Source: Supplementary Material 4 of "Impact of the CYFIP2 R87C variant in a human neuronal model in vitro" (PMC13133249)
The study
The authors use CRISPR/Cas9 to put the epilepsy-associated R87C variant of CYFIP2, a protein of the actin-regulating WAVE complex, into human H9 embryonic stem cells. They make neural progenitor cells (NPCs), neurons and cortical organoids and compare them with wild type.

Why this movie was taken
It belongs to the cell tracking assay on NPCs, which compared wild-type and R87C/R87C cells, each with or without the ROCK inhibitor Y-27632 as a control. The file carries no label, so which genotype and treatment it shows is not certain. Cells were plated in glass-bottom 96-well plates and imaged live at about 50% confluency, at 37 °C, with a 20X objective. The images are digital phase contrast, shown in grey: there is no fluorescent marker. The picture is a 2 by 2 mosaic with visible seams, apparently adjoining fields of one well. One image every 2.5 min for 1 h (25 timepoints). No scale bar or clock is printed.

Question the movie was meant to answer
How do the NPCs move, and how fast and how far, over the hour of imaging?

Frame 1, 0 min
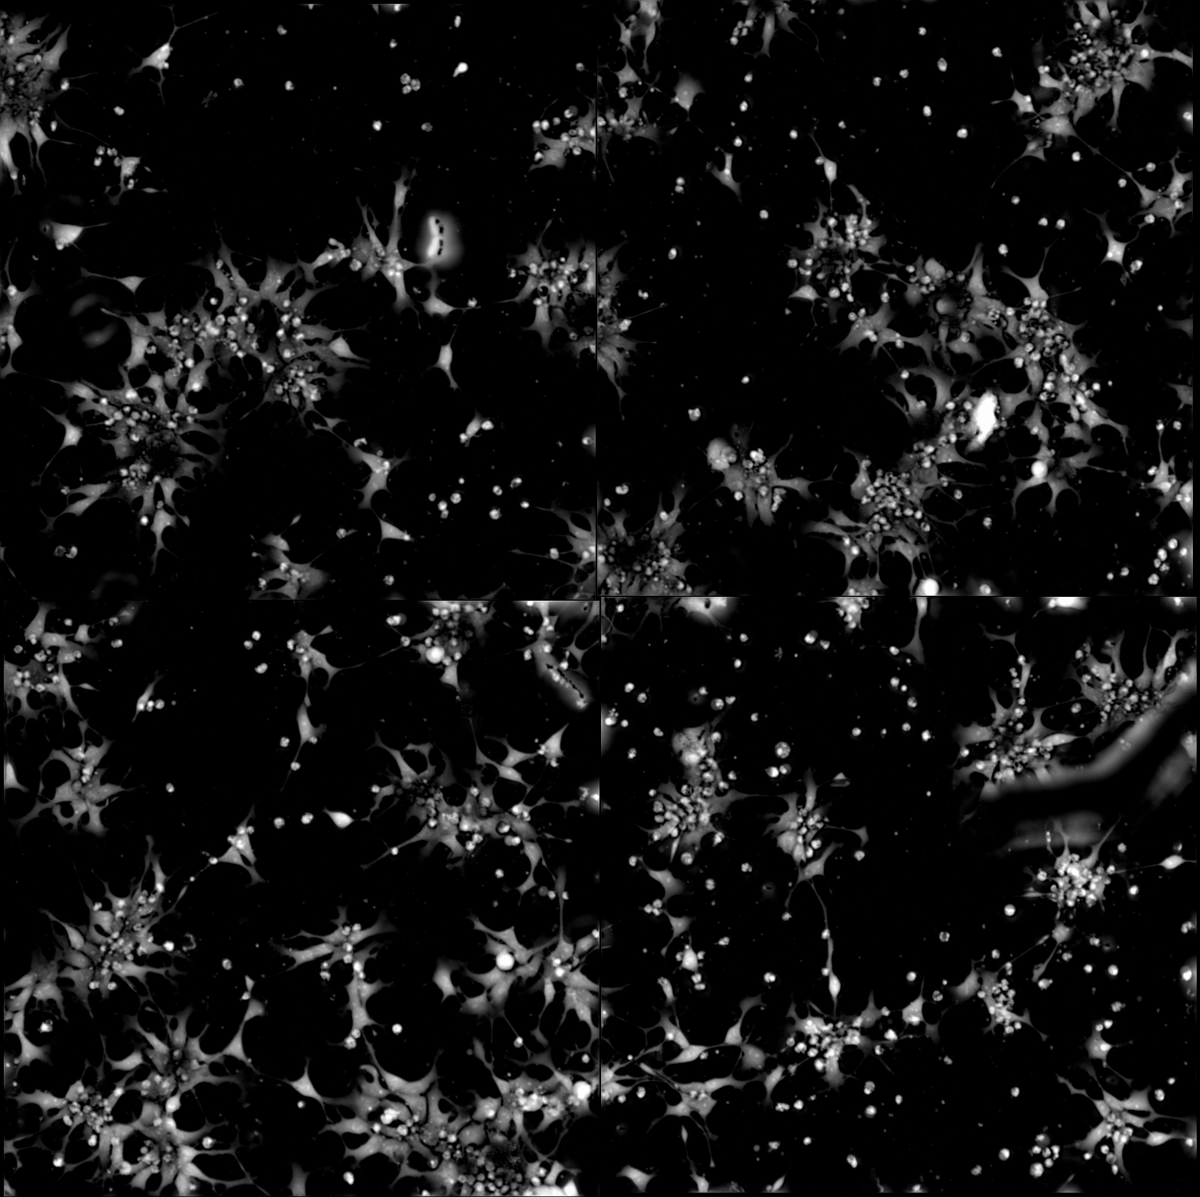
These are human neural progenitor cells, which crawl by pushing the membrane forward with branched actin and pulling the cell body along behind. In other migrating cells, Rac activates the WAVE complex, which contains CYFIP1 or CYFIP2, and WAVE switches on Arp2/3 to build the protruding lamellipodium; Rho and ROCK drive the myosin II contraction that retracts the rear. The experiment asks whether the R87C change in CYFIP2 alters this motility, with ROCK inhibition as a control, but the genotype and treatment here are unknown.

At the start the progenitors are attached and spread, mostly gathered in islands. Cells at the island rims point outward with tapering processes and broader, thin edges, while neighbours stay joined by bridges around cell-free gaps, which suggests that adhesion to one another competes with outward crawling. A few spindle-shaped or multipolar cells sit alone between islands, some joined to neighbours by long thin processes, and these should be the easiest to track. Small, round, bright bodies crowd the island centres and dot the bare substrate; they are probably dead or poorly attached cells, and any drift of theirs should not count as migration. The few larger, smooth round cells may be in mitosis, though dying cells can look alike. One frame shows polarity and shape, not yet speed or direction.

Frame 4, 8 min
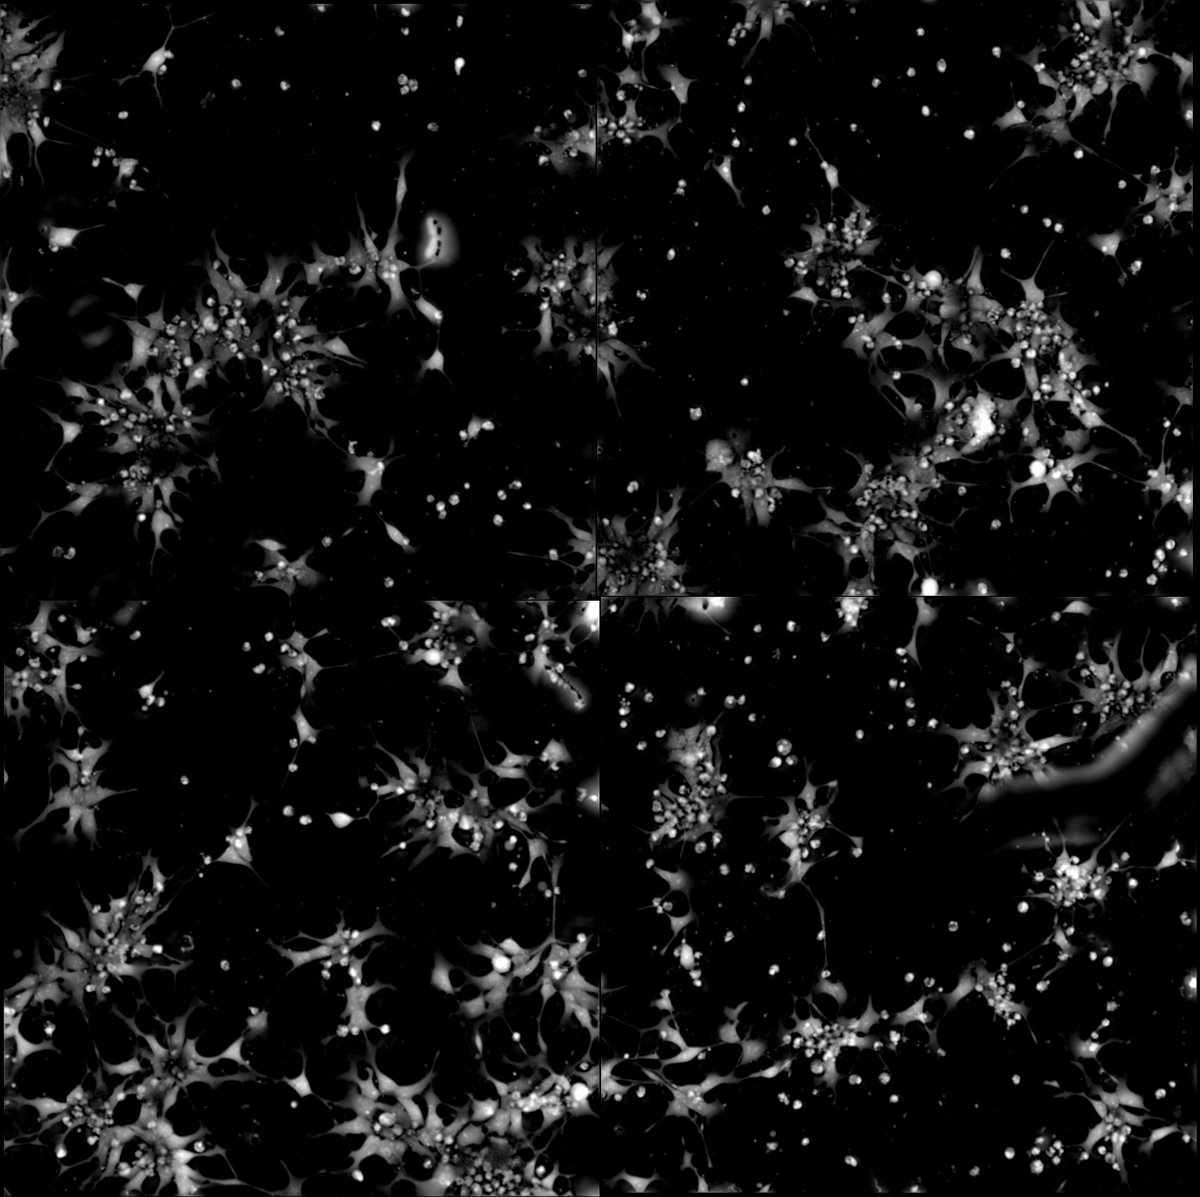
The progenitors are remodelling their edges faster than they are relocating. Over 8 min, island-rim cells extend, retract and swing their processes, yet most cell bodies shift by less than a body length and the islands hold together. The arm reaching outward beside the bubble-like object becomes longer and thinner, while a lone spindle cell below it becomes more triangular and already holds a fine thread to a small cluster below; elsewhere, another triangular cell narrows into a spindle. These changes fit protrusion balanced against rear contraction, probably WAVE-Arp2/3 and myosin II respectively, though phase contrast shows neither.

The cell on the long process between two lower islands shows how contact can hold a cell. Its body, at first a drop with a single thread to the lower island, broadens sideways above that island and stays held by thin processes while its upper tether remains. The body itself does not join the island, so adhesion fixes its ends without yet moving it.

Within the upper-right chain, the thickest, brightest clump starts to flatten, which suggests piled-up cells spreading. A bright, round cell in the same chain is there from the start and stays round; mitosis, detachment or death would look similar. Many loose bodies shift without spreading, consistent with passive drift.

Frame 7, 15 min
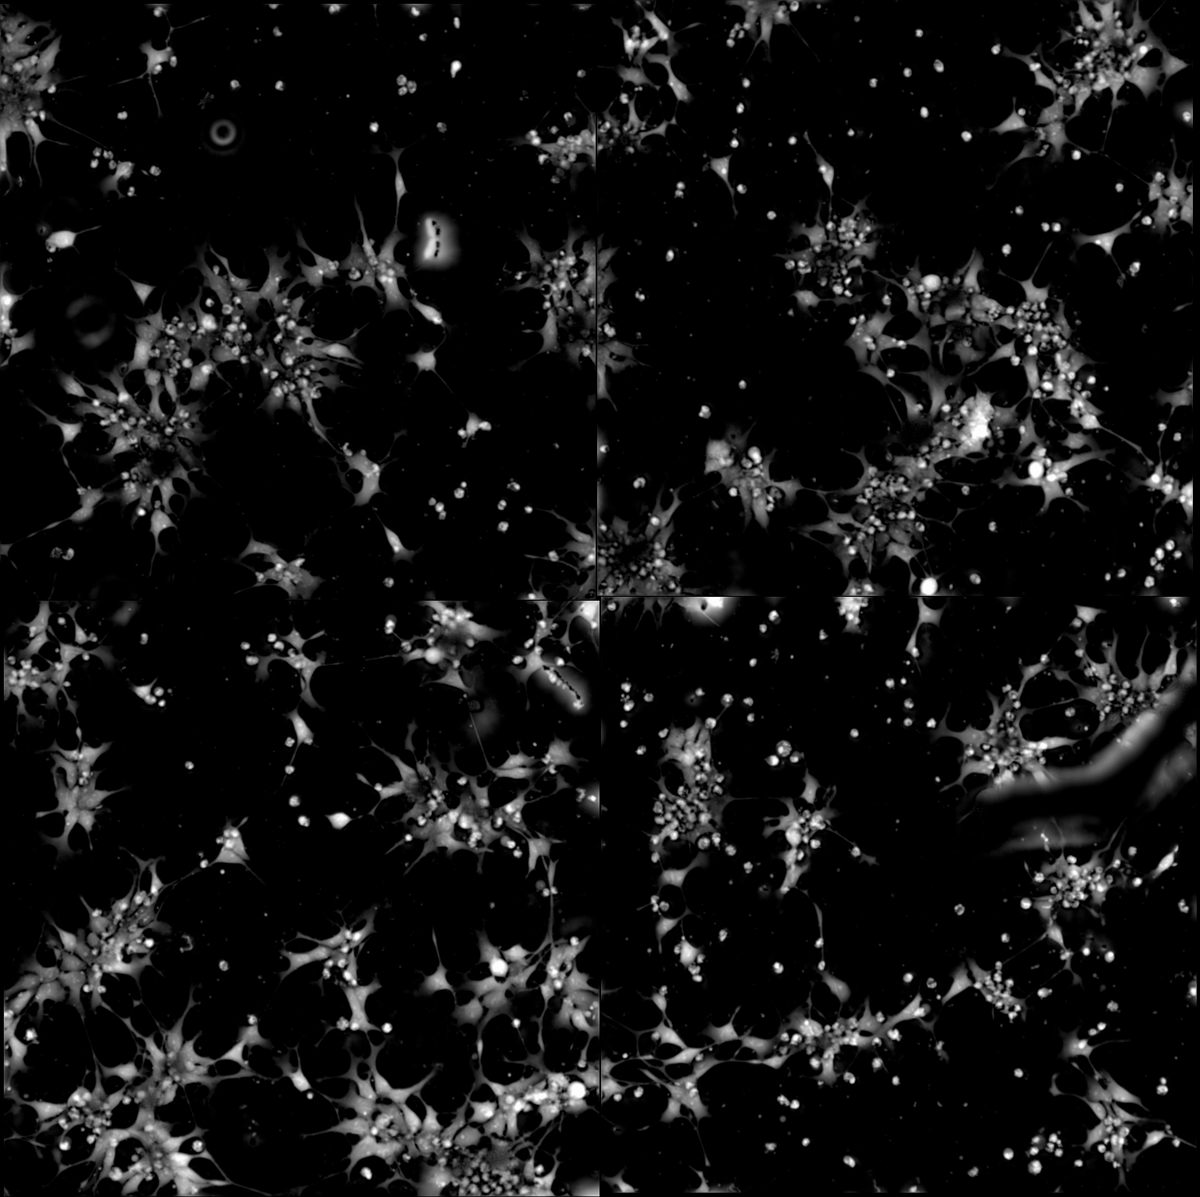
The progenitors keep changing polarity without travelling far: outer cells shift their bodies by a fraction of a body length to about one, while the islands stay in place. Beside the bubble-like object, the outward-reaching cell now hangs on its island by a thinner stalk, and a neighbour has lengthened a second spike. The leading part is advancing but cell-cell adhesion still anchors the rear, which probably limits net displacement.

On the long tether between the two lower islands, the cell body leans to one side and hangs above the lower island on two slender processes, one on each flank. The tether thickens along its upper part while its link to the island above thins. This fits a cell held under tension between two anchors, neither of which has let go.

Existing contacts also tighten: the chain joining the large left island to the multipolar cell below it straightens and thickens. At the left rim of the lower-middle island, a cell raises a straight, narrow spike by 12.5 min while its body stays put, so probing is not yet migration. Several lone cells trade one shape for another, suggesting that they reorient often and so gain little distance. I see no clear division among the bright, round cells, so mitosis remains unproven.

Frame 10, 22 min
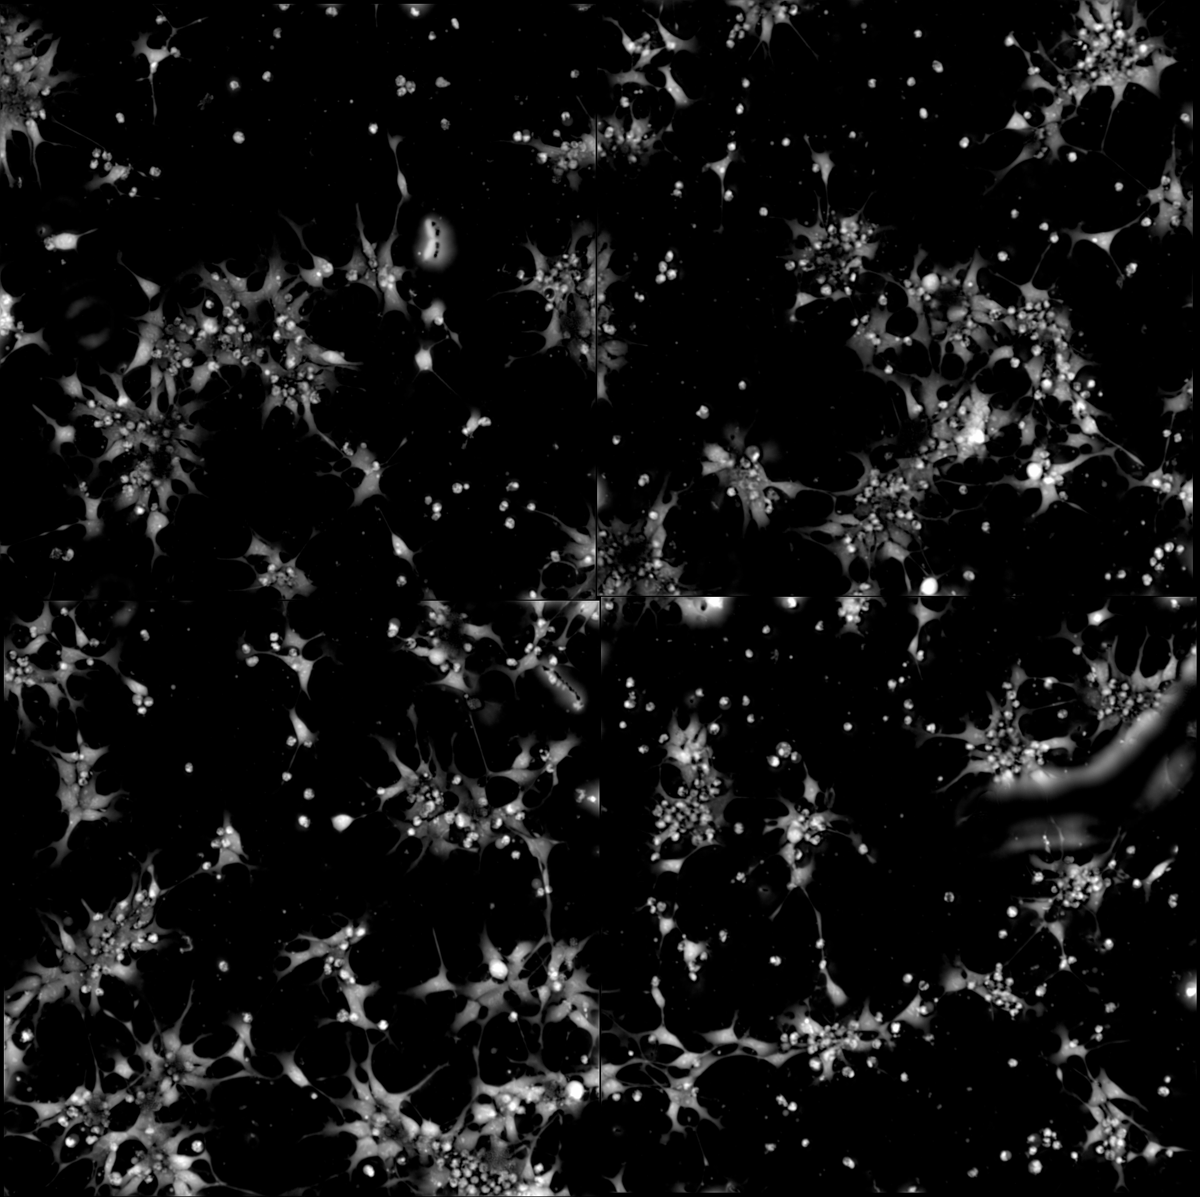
The progenitors still protrude and contract without getting far, but this interval shows how some gain ground. Above the upper island, a cell moves its body slightly outward as its leading process shortens, leaving a thin thread to the island. This fits body advance into the leading process, probably driven by myosin II, with rear adhesion slowing release. The opposite occurs beside the bubble-like object, where a spindle-shaped rim cell pulls in and becomes compact and bright; contraction or weakened substrate adhesion could explain this.

The tether between the two lower islands remains continuous, but the slender processes below its cell fade to faint remnants and the body becomes a drop with a blunt lower end. Its lower hold has probably weakened while the upper one lasts. Near the tether's upper root, a new thin process points in another direction, and a small island on the left extends a curved arm downward.

The bright round cells show no clear division.

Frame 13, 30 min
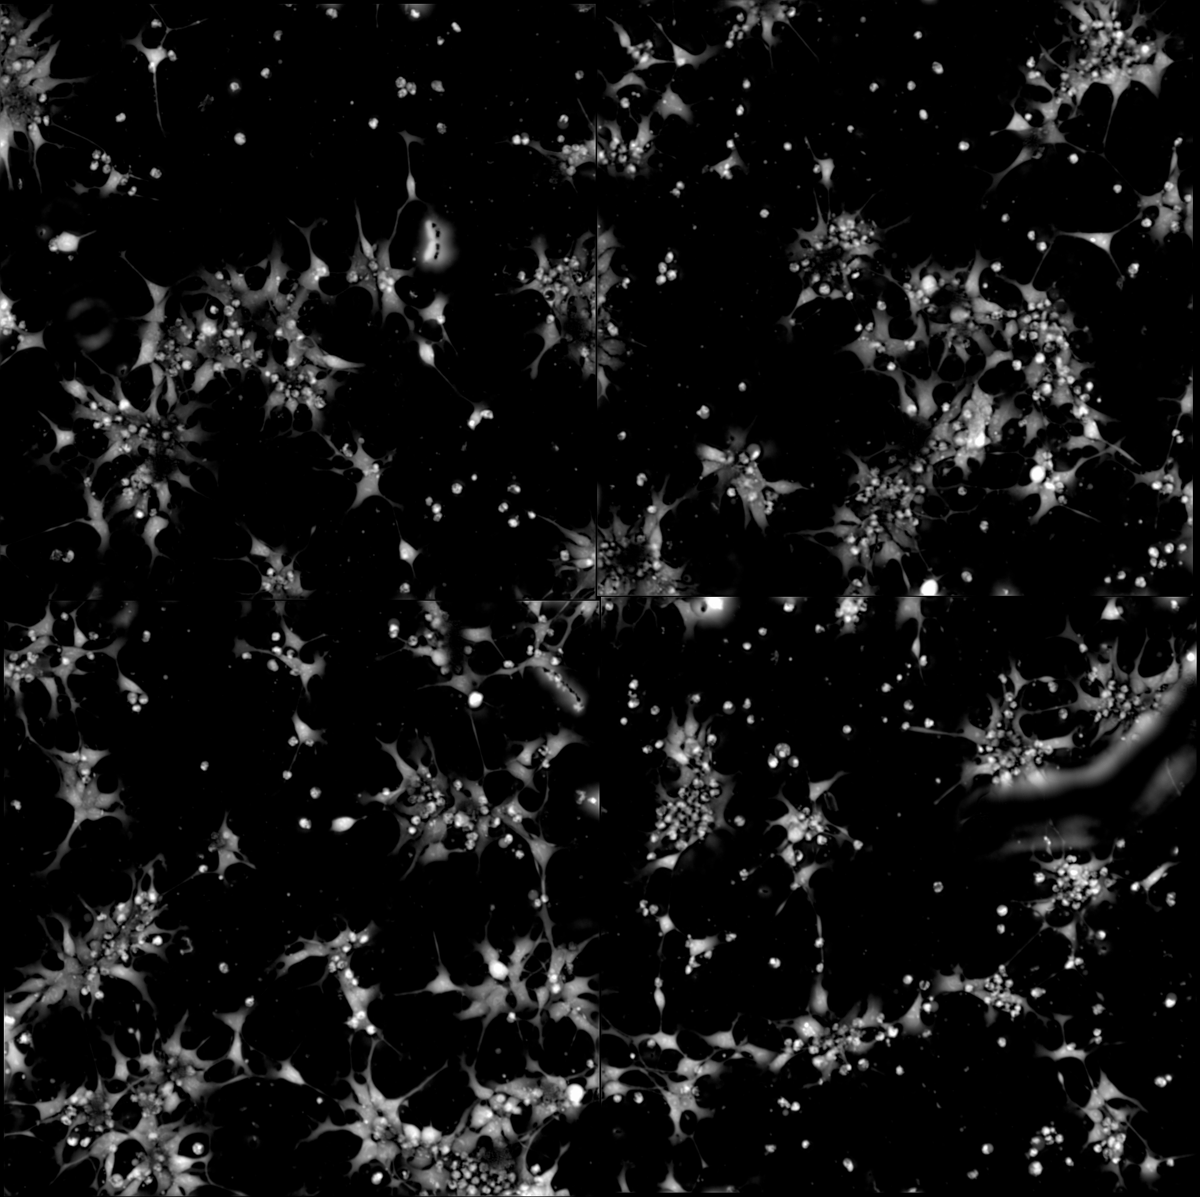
The progenitor on the tether between the two lower islands now reaches the lower one. Its drop-shaped body swings down beside the island and meets a rim cell there through short processes, with a slit still visible between the two, while the upper tether stays continuous and thin. The two round bodies riding on that tether have been there since the start, so they are passengers rather than swellings of the strand. Leading-end adhesion has probably re-formed before the rear lets go, leaving a stretched trailing process rather than a clean retraction.

The lone cell below the bubble-like object behaves in the same way: it now touches the rim cell above it and narrows toward it, while the thread to the small cluster it had long held trails behind. The curved arm on the left lengthens and widens at its tip but ends free, short of the cells below. On the upper of the two tethered islands, a narrow rim cell flattens into a triangle, suggesting broader protrusion.

A round body at the upper end of a thin process in the lower left turns bright after looking dark and grainy in the same place for over 20 min. It was therefore probably there all along, and its change in contrast says nothing about settling or mitosis. Most islands stay put.

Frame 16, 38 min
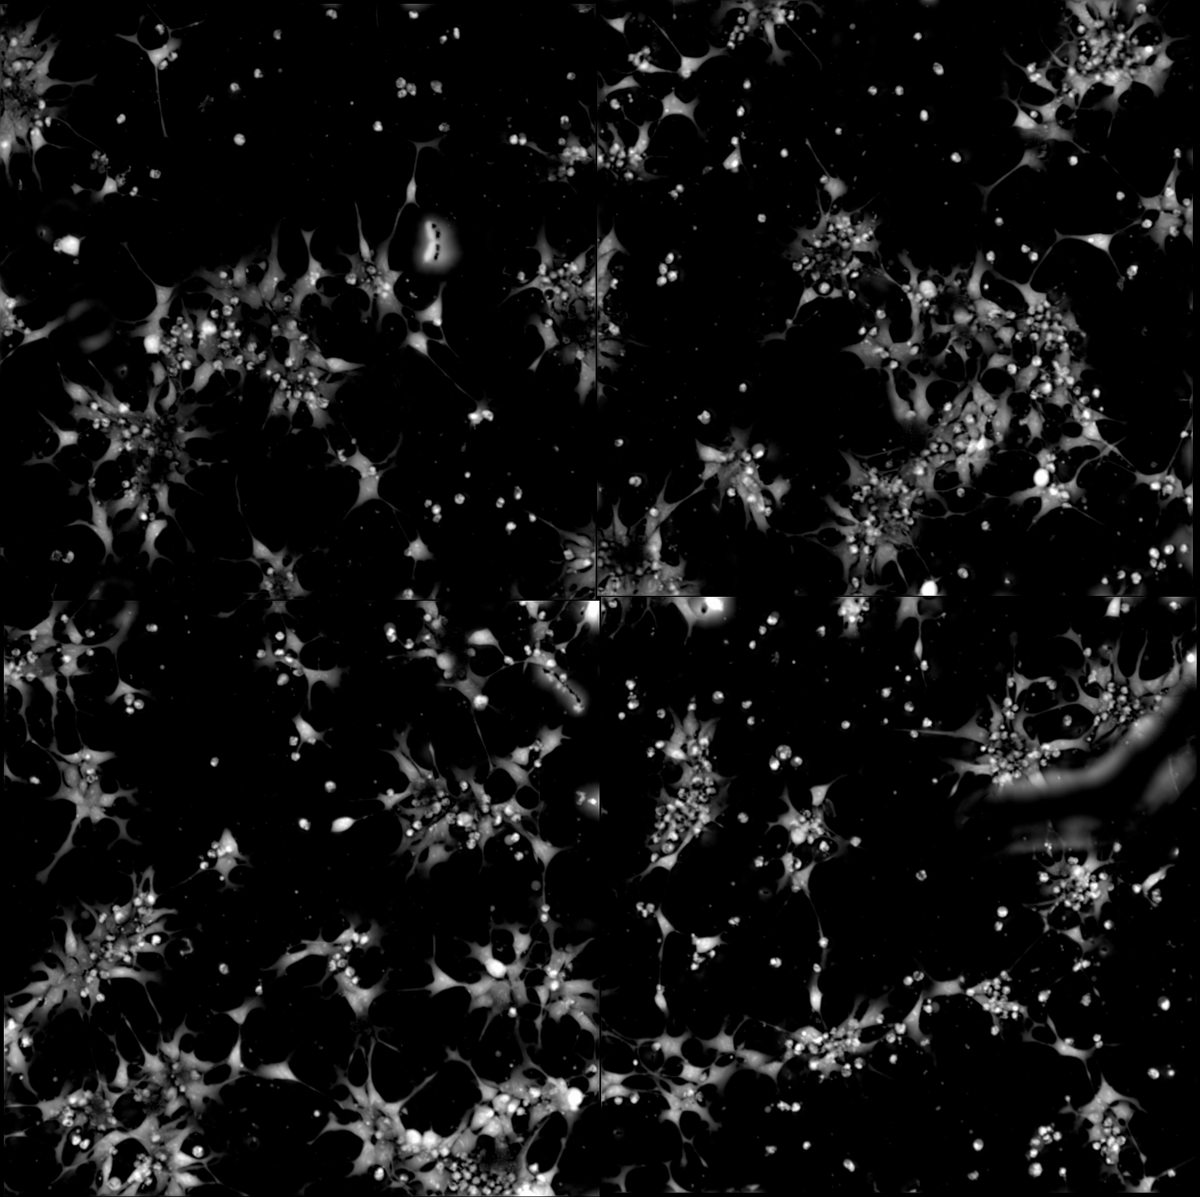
The progenitors now show that bodies can move along their contacts while the far ends stay fixed. The lone cell below the bubble-like object is the clearest traveller: its body shifts by about half a body length toward the rim cell above, to which two short processes now bind it, while its trailing thread to the small cluster lengthens without breaking. Front adhesion has probably become stronger than the rear, yet the rear does not let go. The cell above the upper island goes the other way, sliding back toward its island by about half a body length and undoing its earlier advance.

On the tether between the two lower islands, the cell body narrows and its close contact with the lower island thins to a fine thread, so the contact weakens rather than ends. A drop-shaped cell on a neighbouring strand does lose its thin lower link. Contraction outpulling weak attachments, probably through myosin II, would explain both.

Other cells are probing. Two thin, straight processes lengthen from island rims on the left without their bodies following, and the arm beside the bubble-like object spreads its tip sideways. At the lower left, two round bodies at a junction between groups lose contrast without moving, so the dark break there need not be a real separation.

No bright round cell clearly divides.

